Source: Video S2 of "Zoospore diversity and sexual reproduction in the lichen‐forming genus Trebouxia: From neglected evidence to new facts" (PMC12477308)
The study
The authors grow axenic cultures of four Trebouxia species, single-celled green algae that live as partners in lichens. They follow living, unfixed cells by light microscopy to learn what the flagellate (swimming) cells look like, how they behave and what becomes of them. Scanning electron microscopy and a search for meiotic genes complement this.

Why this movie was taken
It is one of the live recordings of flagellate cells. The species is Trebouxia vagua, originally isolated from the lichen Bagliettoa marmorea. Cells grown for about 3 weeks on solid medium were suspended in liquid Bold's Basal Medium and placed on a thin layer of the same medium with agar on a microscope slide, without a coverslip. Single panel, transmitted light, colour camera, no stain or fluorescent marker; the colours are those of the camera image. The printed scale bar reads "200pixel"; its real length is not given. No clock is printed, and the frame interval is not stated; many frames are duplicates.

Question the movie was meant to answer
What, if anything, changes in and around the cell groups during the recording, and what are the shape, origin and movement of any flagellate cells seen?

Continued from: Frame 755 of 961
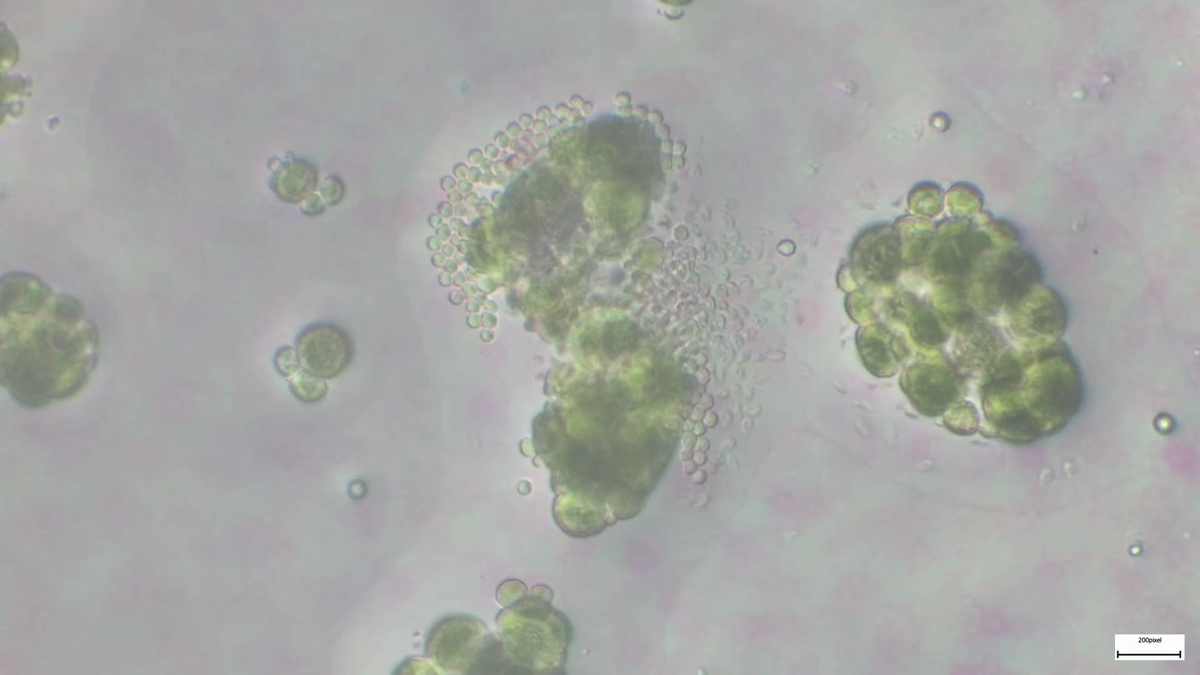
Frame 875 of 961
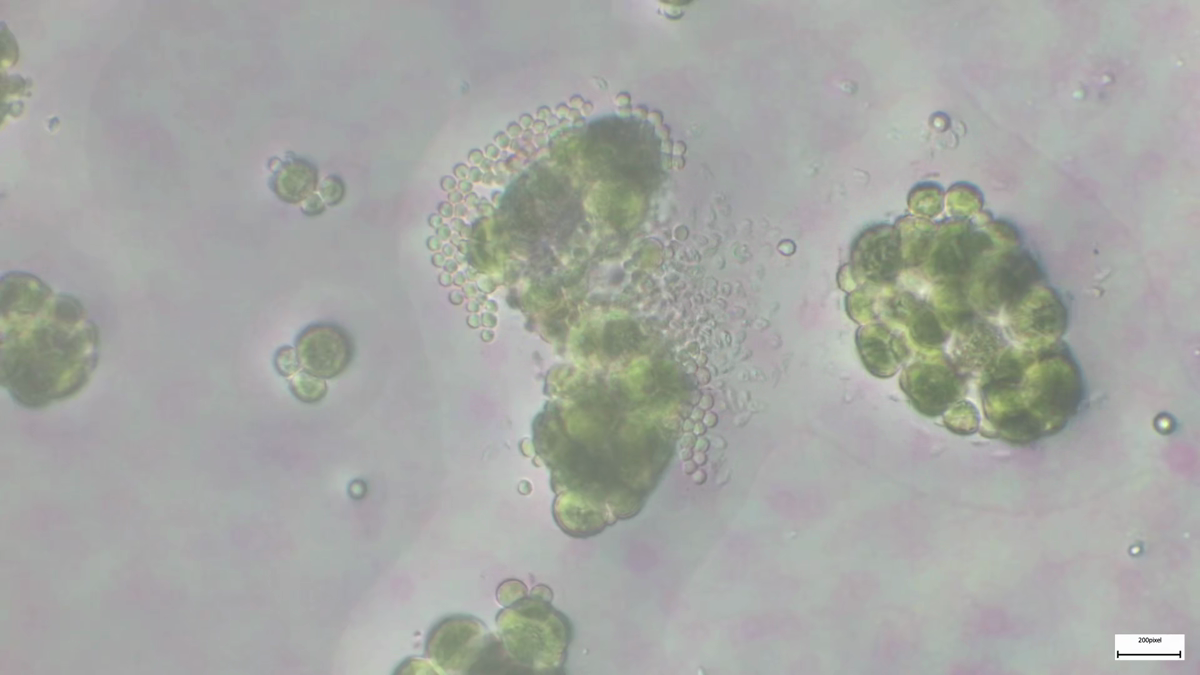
The brood keeps dispersing: the core loosens further, and swimmers accumulate slowly around the compact group, most on its upper and near margins and more now beyond its far side. They still cross the gap continually. Swimmers are about as dense in that gap as around the group, and move equally fast in both places, each shifting roughly a sixth of its length per frame. They therefore do not slow down or stop on arrival.

What keeps them there is probably the water. A thin line around the central and compact groups marks the edge of a shared film, and the swimmers range widely inside it but are not seen outside. The lone cells beyond it, each in its own small film, receive no visitors. A pool held by large cells would collect swimmers without any attraction, although chemical cues are untested. Others continue to swim at the waist on the opposite side of the central group.

The fringing cells hold their rows, arguing against a current. Flagella and fusion remain unresolved, and the candidate sporangium stays closed.

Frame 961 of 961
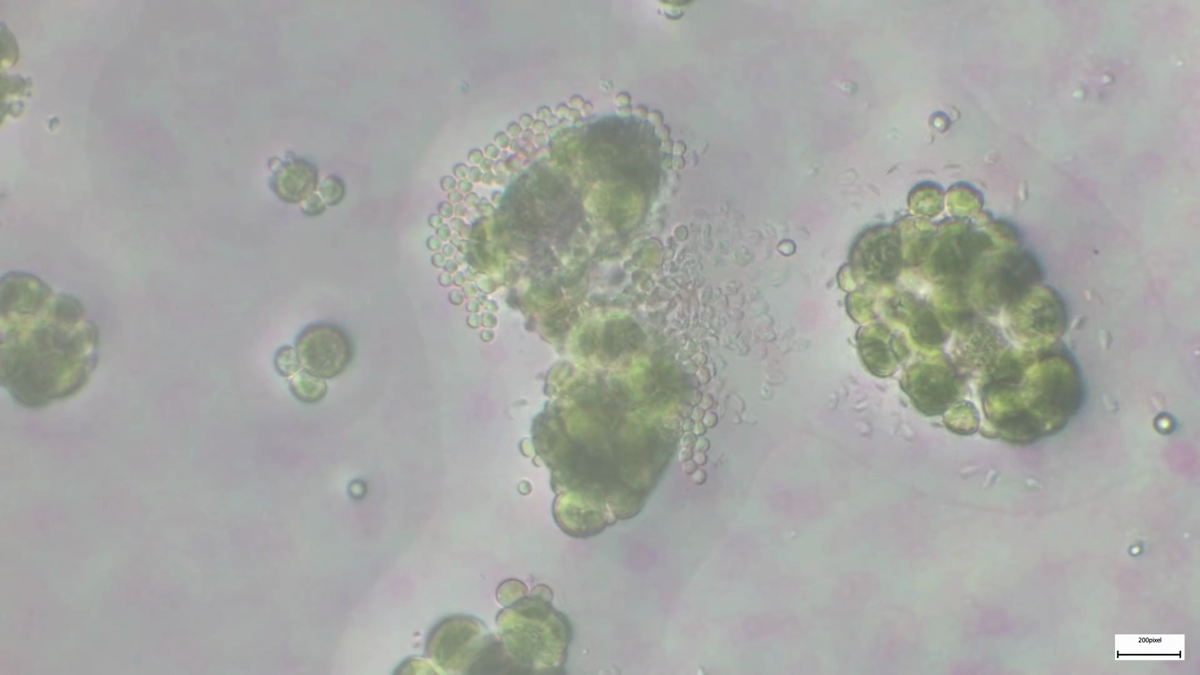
The swimmers now surround the compact group as a loose halo of slender daughters. Most are still on its upper and near sides, but the far side and the lower edge facing the central group fill in as well. A few also reach the third large group, which the same water film touches; one stays wriggling between two of its cells. They keep changing position while the round fringing and lone cells stay put, so flagellar swimming remains the best explanation, though flagella are unresolved.

The halo ends at the edge of the film, and swimmers are still crossing the bridge of water from the opened site. Accumulation in a shared pool therefore explains it without attraction, which remains untested. A release from the compact group is not needed: its granular candidate shows no change, and the halo grew gradually, first on the side nearer the source.

Some daughters swim side by side; one pair stays together for about twenty frames and then appears to slide apart, so no fusion is discernible. The movie thus shows elongated, apparently naked cells leaving their sporangia and dispersing, without revealing whether they are zoospores or gametes.

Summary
*Trebouxia vagua* mother cells divide internally into many daughters, which stay in a sporangium until its envelope opens. No clock is printed, so times are frame numbers. From frame 1 one pale sporangium swells steadily, carrying its packed daughters outward together, while a dark mass in the neighbouring upper lobe also expands into the gap between them. The free margin bulges at about 190 and the first daughter emerges at about 225; by 271 several lie outside along a broader opening.

Single cells swim free from about 331. Between about 371 and 387 the crowd abruptly enlarges by about a fifth as fresh elongated cells fan out from the side of the upper lobe, which pales: probably a second sporangium, or a deeper part of the first, discharging. From 395 the daughters disperse one by one, crossing to the compact group and, from about 467, appearing on the opposite side of the central group. By 961 they form a loose halo around the compact group, confined to the water film that the groups share. Round neighbouring cells hold still throughout, so self-propulsion, probably flagellar, is likelier than a current. Such dispersal could carry algae to new sites or, if the cells are gametes, to partners.

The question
The movie answers it largely. The change is clear: swelling (1–185), opening (190–249), first release (225–275), a second surge (371–387) and dispersal (331–961), while other cell groups stay put. Origin is clear for the first brood, probable for the surge (upper lobe), and the halo is best explained by cells from both. Shape is clear: slender, oval or comma-shaped cells, apparently naked, about 1.3 times as long as the round fringing cells are wide. Movement: little independent motion inside the sporangium, turning near the exit, then smooth individual swimming at roughly a sixth of a body length per frame; real speed cannot be given without a clock. Flagella are never resolved, and no fusion is seen, so zoospores and gametes remain indistinguishable.

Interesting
1. Swelling precedes release, and the daughters look passive while enclosed (frames 1–249). Water uptake by a matrix with wall softening may open the exit, rather than agitation from within. Swelling: sure, since it continues evenly at fixed focus; passivity: fairly sure at this resolution; cause: unknown. Test: high-speed, high-magnification imaging, with changed osmolarity, protease inhibitors or flagellar inhibitors.

2. Release is two-step: a slow leak of single cells, then an abrupt surge (371–387) as the upper lobe clears. The surge is certain; whether it is a second sporangium or a deeper part of the first is not. Test: image in depth from before opening, and look for one or two empty walls.

3. Swimmers stay inside the shared film around the groups and accumulate around the compact group, while lone cells in separate films receive none. Confinement by the film edge is well supported; added attraction is untested. Test: repeat in deeper liquid, and offer inert beads, dead cells and live cells.

4. Uniform, round, immobile cells sit beside sporangia yielding elongated cells (1, 125, 961). One culture may make both walled spores and flagellates, or the round cells may be settled flagellates. I am sure of the two forms, not of their relationship. Test: follow isolated swimmers and round cells for days, with wall stains and flagellar tubulin labelling.

